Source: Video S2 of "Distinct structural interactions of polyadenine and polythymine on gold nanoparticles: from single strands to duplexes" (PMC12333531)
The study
The authors attach thiolated single-stranded DNA, 45 bases of only adenine (polyA) or only thymine (polyT), to gold nanoparticles about 3.5 nm in diameter, and use spectroscopy and electron microscopy in liquid to ask what conformation the strands adopt on the gold. There are no cells.

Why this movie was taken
To follow the particles, most likely polyA-coated, in a liquid cell (100 nm channel, 30 nm silicon nitride windows) under continuous electron beam exposure. It is a single-panel, greyscale HAADF-STEM time series in which gold appears bright; there is no fluorescent marker. The text links Videos S1 and S2 to a dose of 20 electrons per square ångström per frame. Contamination can build up and change the contrast. Scale bar 20 nm; frame interval not stated and no clock printed.

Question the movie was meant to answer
How do the coated particles move in liquid, and how do their positions relative to one another behave over time under the beam?

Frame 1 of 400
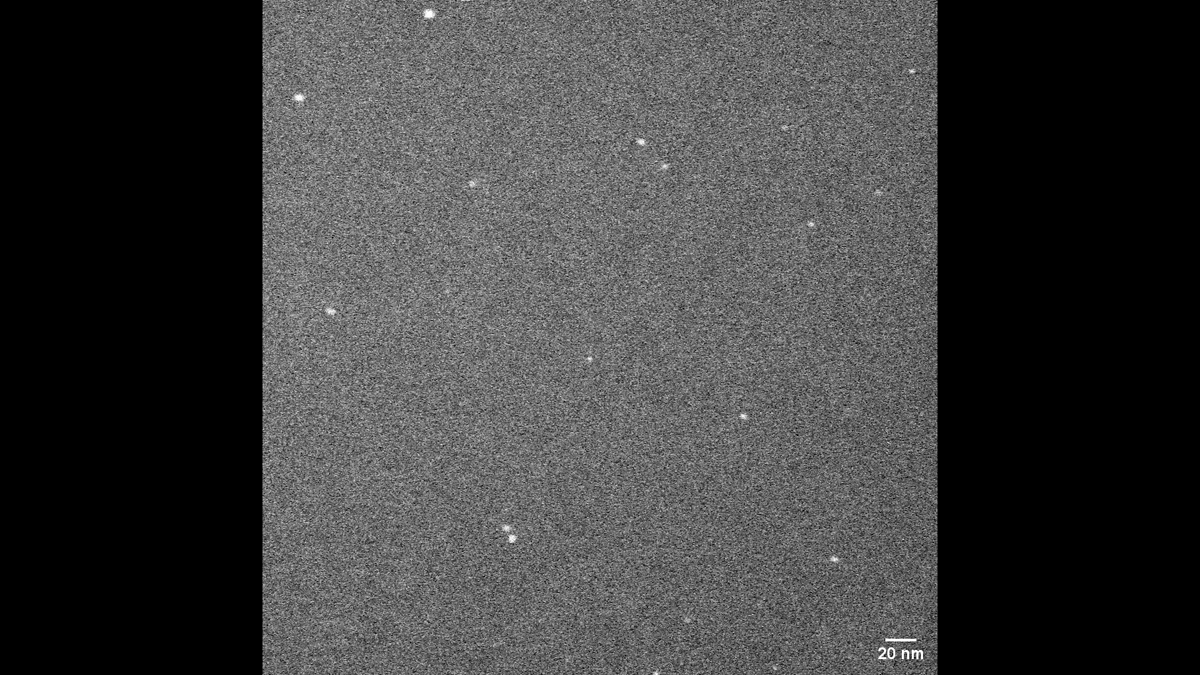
The system is a set of gold nanoparticles, about 3.5 nm across, each probably carrying 45-base polyA strands anchored by a terminal thiol, in a thin liquid layer between silicon nitride windows. Only the gold scatters strongly enough to be seen; the DNA shell is invisible and must be inferred from how the cores behave. Negatively charged strands normally keep such particles apart by electrostatic and steric repulsion. From other work, adenine has the highest affinity for gold of the four bases and thymine the lowest (PMC9250518), so polyA can lie along the surface, whereas a fully stretched 45-mer would reach well over 20 nm. How closely cores approach, and whether they stay together, could therefore report on the shell, although the beam may itself alter DNA, charge and window adhesion.

At the start the particles are dispersed: close to twenty cores, several of them faint, lie across about 435 nm, mostly tens of nanometres apart. One pair sits about 8 nm centre to centre, leaving a gap of roughly 4 nm if both cores are 3.5 nm; another pair is about 22 nm apart. These are projected distances, so partners could lie at different depths. The unequal brightness probably reflects differing core size, focus or motion during the scan. One frame cannot tell diffusing particles from window-bound ones.

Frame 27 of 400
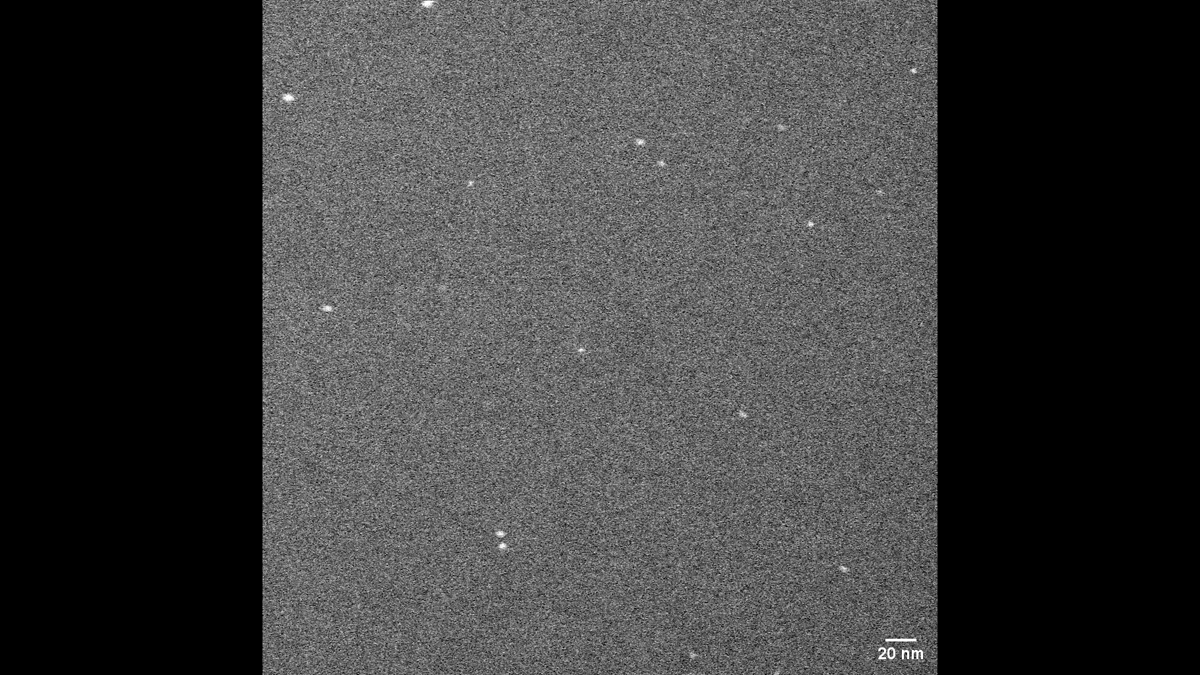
The cores creep over a few nanometres instead of diffusing freely, so most are probably held at or near a window and crawl under the beam. Unhindered particles of this size would normally travel far more than this during a scan, though the frame interval is unknown. The movement is not a shared stage drift: several cores in the upper right barely move, while the leftmost and uppermost shift about 7 nm outward and one near the lower edge advances about 24 nm, mostly in steady steps. That directionality suggests beam-driven charging, liquid flow or window bowing added to thermal motion.

The close pair moves together by roughly 6–8 nm and turns by about 15–20°, yet its spacing stays near 7–8 nm. Such coupled motion suggests a real association, perhaps through overlapping or bridging DNA shells, but adhesion to a common patch could also do this. The wider pair closes slightly, from about 22 to 20 nm, because one partner moves while the other stays put.

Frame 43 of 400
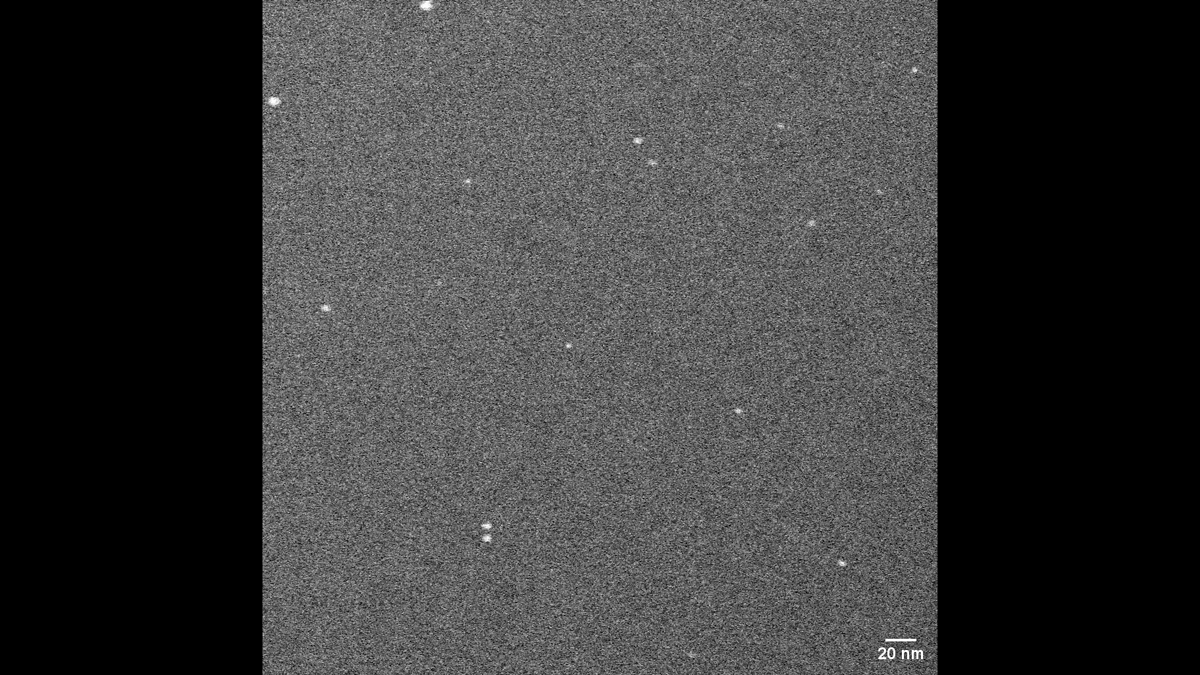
The particles keep creeping, and how far each one travels seems to depend on local adhesion. Four cores toward the upper right stay put within about 1 nm, while the leftmost core, one of the brightest, slides about 9 nm and a smaller central core moves a similar distance. Much of this motion is leftward, and the lower-right core moves up into the field rather than outward, so my earlier outward pattern, and window bowing with it, now looks less convincing. Beam-driven flow or charging acting on unequally stuck particles is more likely.

The close pair travels farthest, about 11 nm, turning another 10° or so but keeping its spacing near 8 nm. This strengthens the case for a linked unit, probably spaced by DNA shells, whose strands would then be far from fully stretched. The wider pair closes from about 20 to 17–18 nm, mainly because the dimmer partner approaches. This could be attraction, but that partner also follows the general leftward drift.

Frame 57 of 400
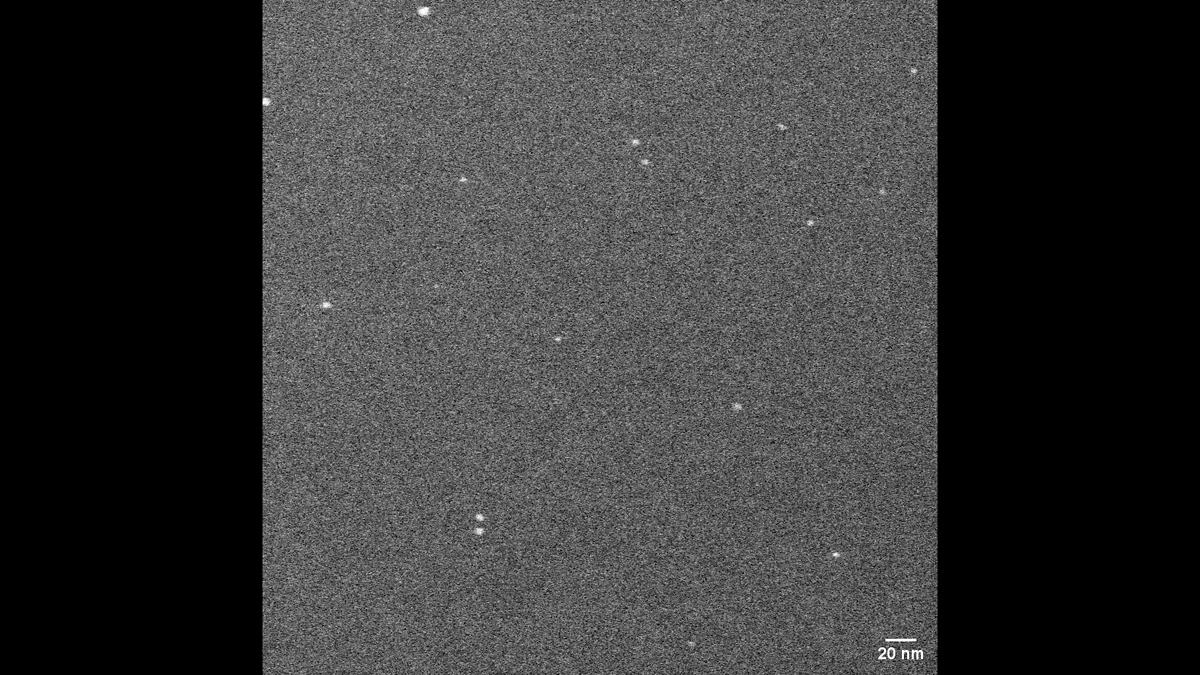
The cores still crawl under the beam, but their motion now looks more collective. The lowest cores move about 5–7 nm up the field, those at mid-height mostly 2–4 nm, the upper-right group barely moves, and the topmost core comes down about 4 nm. This graded convergence corrects my emphasis on local adhesion: a field-wide influence, perhaps beam-driven flow, charging or window deformation, probably contributes, though scan distortion could mimic some of it. Sideways steps remain individual: a central core moves about 7 nm leftward while others hardly shift.

The close pair travels about 7 nm together, tilting roughly 15° and swinging back, so its link or shared anchorage seems flexible. Its spacing of 8–9 nm is essentially preserved; the slight late widening is within measurement error.

The wider pair closes from about 17 to 14–15 nm, again because the dimmer partner approaches. Extended shells could already touch across this gap, but attraction is not yet separable from leftward drift.

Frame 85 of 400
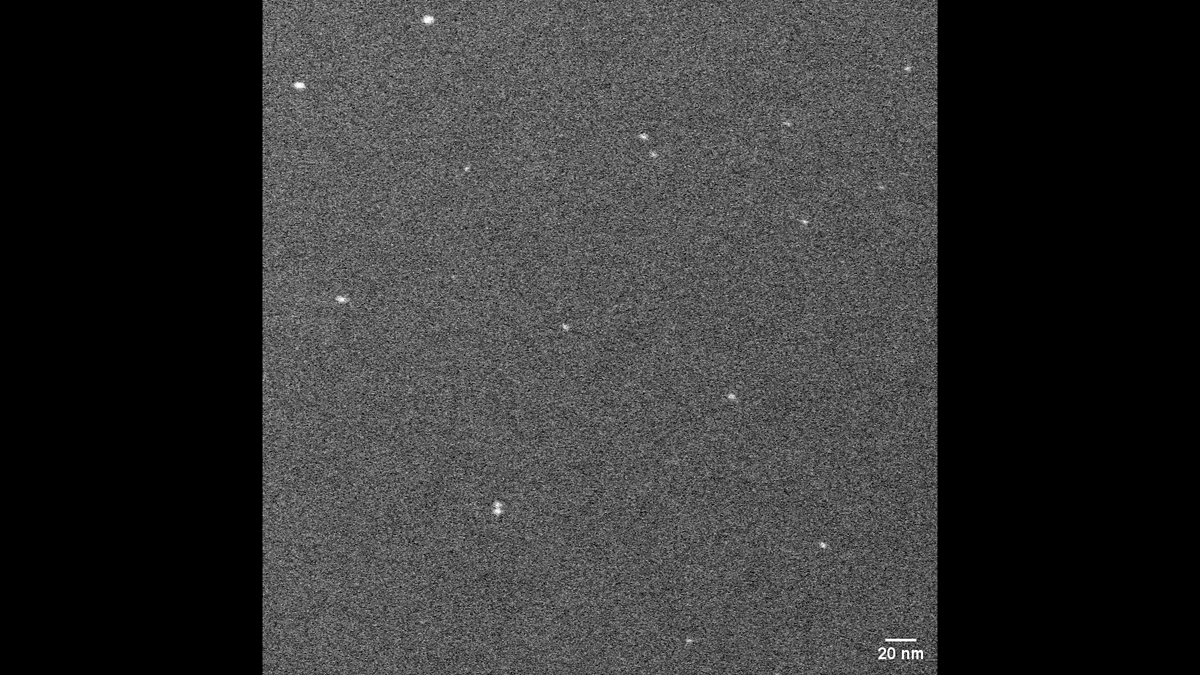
The close pair briefly collapses into one body and then only partly reopens, so its DNA shells no longer hold the cores at 8–9 nm. The spacing falls to about 7 nm by frame 69 and 5–6 nm by frame 75, the two cores merge into a single outline around frames 77–79, and they separate again to 5–6 nm at frames 81–83 before ending at 4–5 nm with roughly 1 nm between them if each is 3.5 nm. Because the cores come apart again, they have not fused. The strands may have been compressed, displaced, laid flat on the gold or damaged by the beam, or the pair may have tipped so that one core overlaps the other in projection. The pair moves about 15 nm meanwhile, tilting and swinging back.

The wider pair travels about 6–7 nm together, now rightward, but its spacing only fluctuates around 12–15 nm, so its approach has slowed or paused.

Across the field, left-hand cores move right, up to 24 nm, while most right-hand ones edge left, reversing the earlier leftward drift. The two brightest upper-left cores close from about 119 to 93 nm, but most spacings shrink by only a few percent, so the inward influence, probably beam-driven, is uneven and does not by itself account for the close pair.

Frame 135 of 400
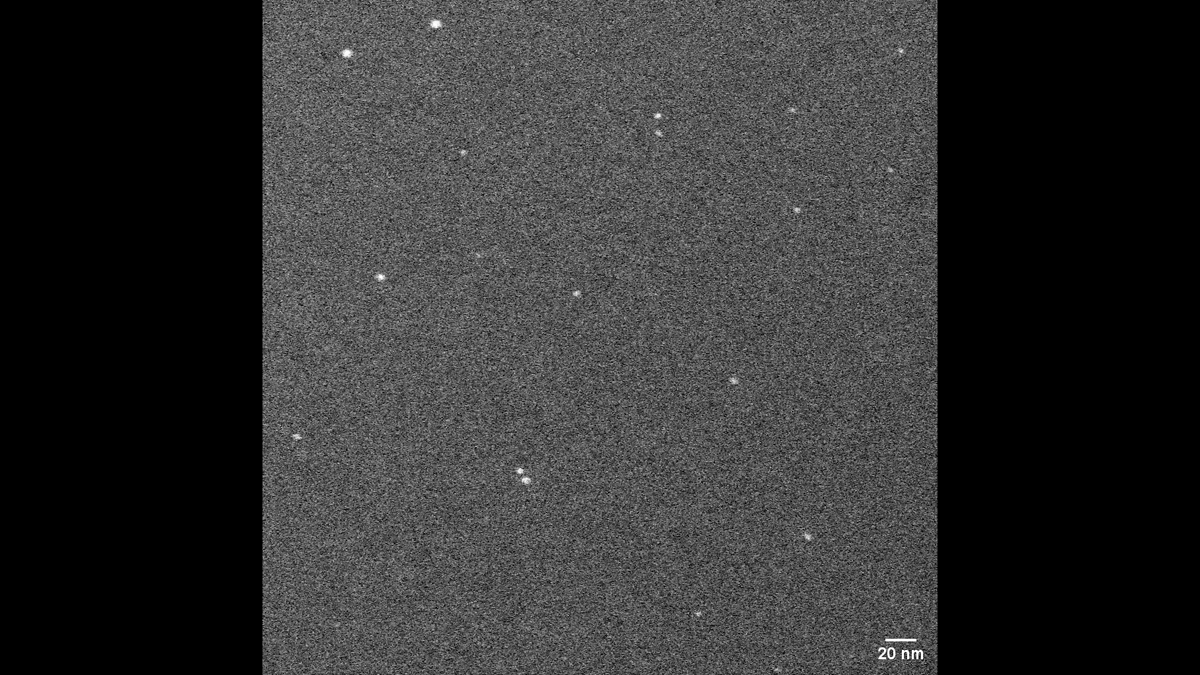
The close pair comes apart again after its near-contact, so the cores neither fused nor locked together, and something flexible probably still separates and links them. They stay partly merged at about 4 nm spacing until roughly frame 95, flicker between 4 and 6 nm to frame 103, reach 8–9 nm near frame 118 and settle around 7–7.5 nm, while travelling some 26 nm together. Their DNA shells may compress and recover, or the pair may tip out of plane, shortening only its projected spacing; the beam could also drive this, since citrate-coated gold pairs can attract and then repel under electrons without any DNA (PMC11656691). A fixed particle size alone would not set a 7–8 nm spacing.

The wider pair fluctuates more widely, opening to about 16 nm near frame 105, closing to 9 nm at frame 133 and ending near 11 nm, while turning about 20–25°, so there is no steady approach.

Elsewhere the inward movement strengthens: left-hand cores advance about 29–37 nm rightward and upward, lower ones rise, right-hand ones mostly shift 9–13 nm, and a new core enters from the left edge. Most spacings across the field shrink by up to about 10%, but the two brightest upper-left cores close from 93 to 60 nm. These are too far apart for ordinary shell contact, so an uneven beam-driven influence is probably at work; the close pair opens against it.

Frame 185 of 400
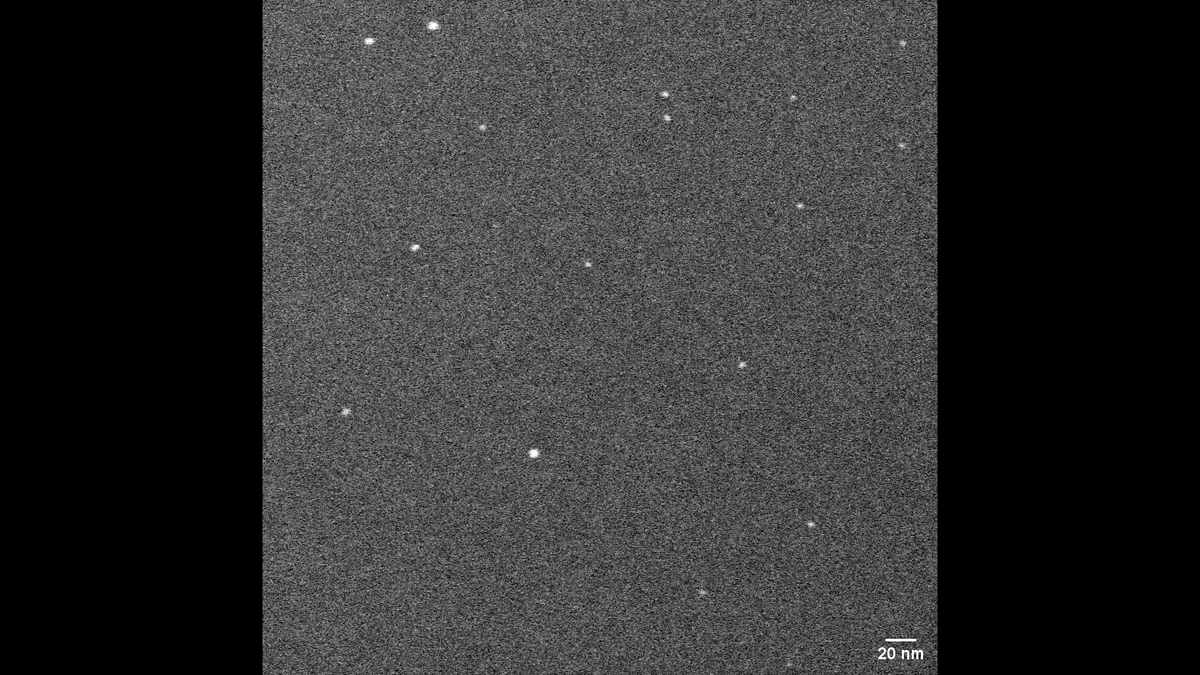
The close pair closes again, this time into a single compact body, so the DNA shells no longer keep its cores visibly apart. The roughly 7 nm spacing has collapsed by frame 143 to a joined, elongated body, which turns as it travels about 16 nm, then looks nearly round by frames 177–185. The beam may have damaged or displaced strands, allowing gold contact and perhaps fusion, but nothing here reports the state of the DNA. In other liquid-cell work, citrate-coated gold pairs join once their ligand layers overlap (PMC5788991), so shell overlap followed by attachment is one route. However, one core lying above the other could also give a compact, brighter spot, and the pair has separated before.

The wider pair does the opposite: after touching about 9 nm near frame 149 it opens to 15–16 nm, mostly late, so its earlier approach was not steady attraction. The two brightest upper-left cores close from about 60 to 42 nm, still too far apart for their shells to meet easily.

Most cores now move upward and rightward: left-hand ones 17–35 nm, right-hand ones usually less. Most spacings still shrink by about 4%, so convergence continues on top of a shared drift; graded flow or charging fits this better than a uniform inward pull.

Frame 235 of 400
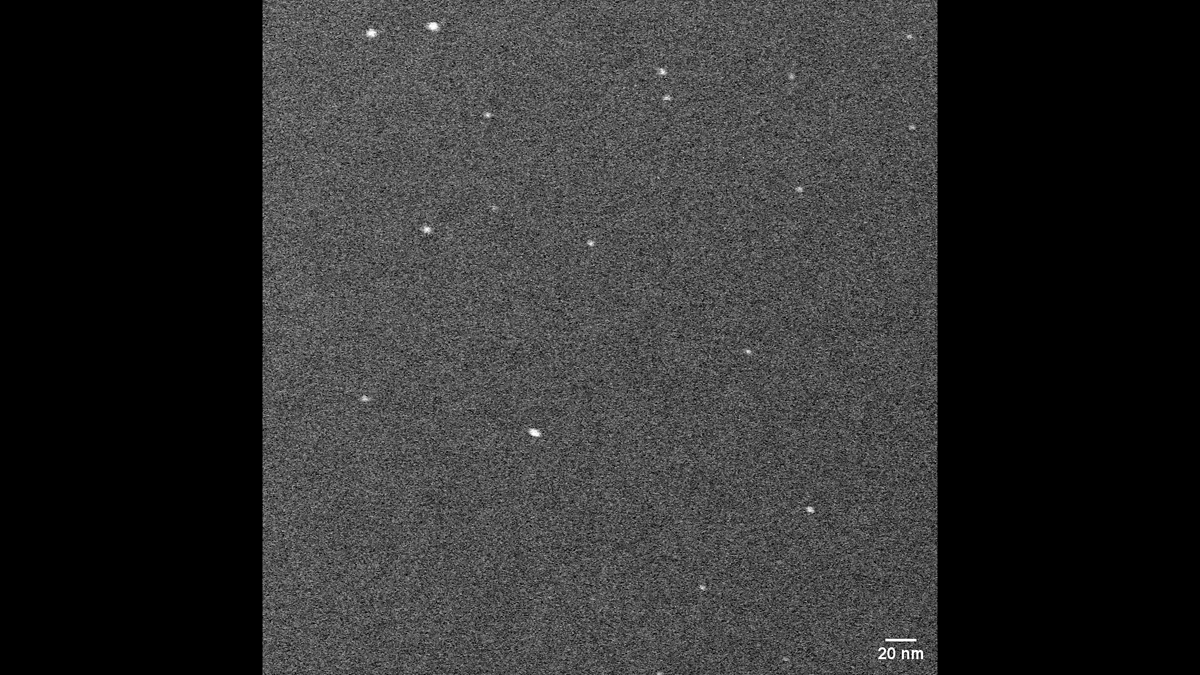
The close pair stays joined, but it has not coarsened into a single sphere. The nearly round body of frames 185–193 becomes elongated by frame 202 and remains so, roughly 8 by 5 nm, while its long axis swings toward vertical and then, by frame 235, closer to horizontal. This corrects my reading of rounding as possible fusion: a joined dimer probably tipped toward an end-on view and back. No gap reopens, so the cores may touch or share a narrow neck, or a thin, collapsed DNA layer below the image resolution may still separate them.

The wider pair stays dynamic, closing from about 16 to 11–12 nm by frame 202, then opening to 18 nm. That argues against steady attraction, though a loose DNA link or shared drift remains possible. The bright upper-left cores hold near 41–43 nm, their approach stalled.

Most cores creep 8–15 nm up the field, but the topmost barely moves, and two near the right edge shift outward, so local adhesion probably still modifies a shared beam-driven drift.

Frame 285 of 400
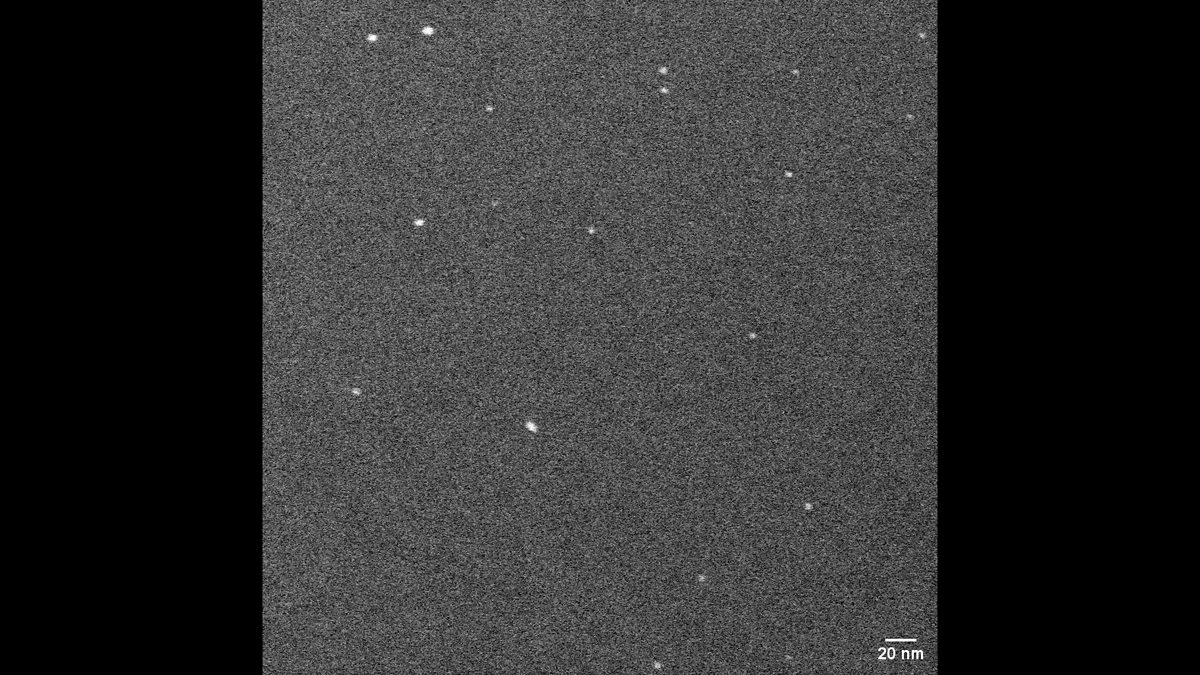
The joined pair stays together and keeps tumbling. Its body appears elongated, then more compact around frame 252, then nearly upright at frame 268 and oblique by frame 285, without a clear gap reopening. This reversible shape change supports a tilting dimer over a fusing sphere, although motion during a scan can distort outlines. It creeps only about 5 nm, so it probably rocks on a local anchor. Images at this resolution cannot tell direct gold contact from a thin remnant of DNA.

The wider pair narrows from about 18 to 13 nm, mainly late, as its lower core rises while the upper hardly moves. It remains within its earlier range, so this need not mean binding.

The bright upper-left cores close late from about 40 to 36 nm, so calling their approach stalled was premature. They move down while most others creep upward by 4–12 nm, and sideways steps differ, which implies beam-driven drift modified by local adhesion.

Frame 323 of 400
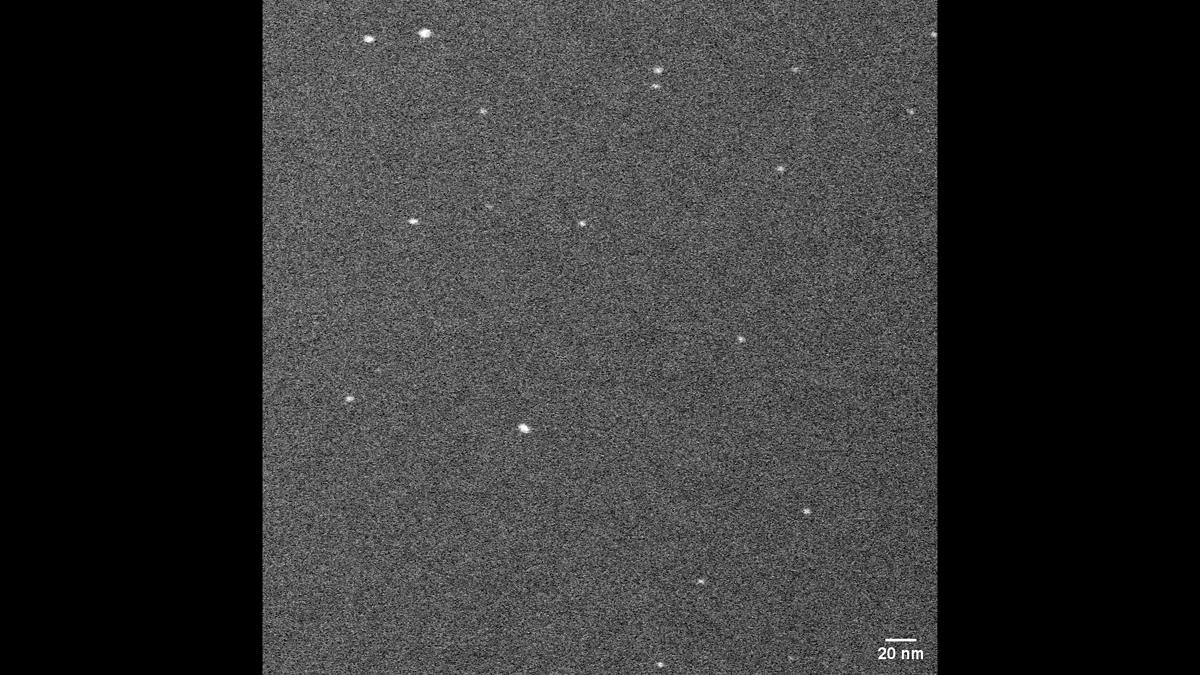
The joined pair remains a single unit that rocks gently on its anchor. It stays oblique and bright while moving only about 5 nm leftward, and no gap reopens. Its persistence fits gold contact or a collapsed DNA remnant between the cores, but does not tell them apart.

The wider pair holds near 13 nm until about frame 304, then narrows to about 10 nm as its lower core rises faster than the upper and both slide left. This comes close to its earlier minimum of about 9 nm, so attraction through overlapping shells is possible but capture is not shown. The bright upper-left cores keep about 37 nm apart, so their late approach has not continued.

The shared drift changes direction: most left-hand and central cores creep 4–8 nm leftward, while the lower ones stop rising and descend from about frame 310. At about the same time the diffuse scattering between the cores, which had fallen by about a quarter since the start, begins to rise, while the gold signal does not follow it. The liquid layer, the windows or a contamination film is therefore probably changing as the drift reverses. One core moves about 8 nm out toward the upper-right edge. Such reversals argue against steady mutual attraction across the field, favouring changing beam-driven flow, charging or window deformation, with scan distortion also possible.

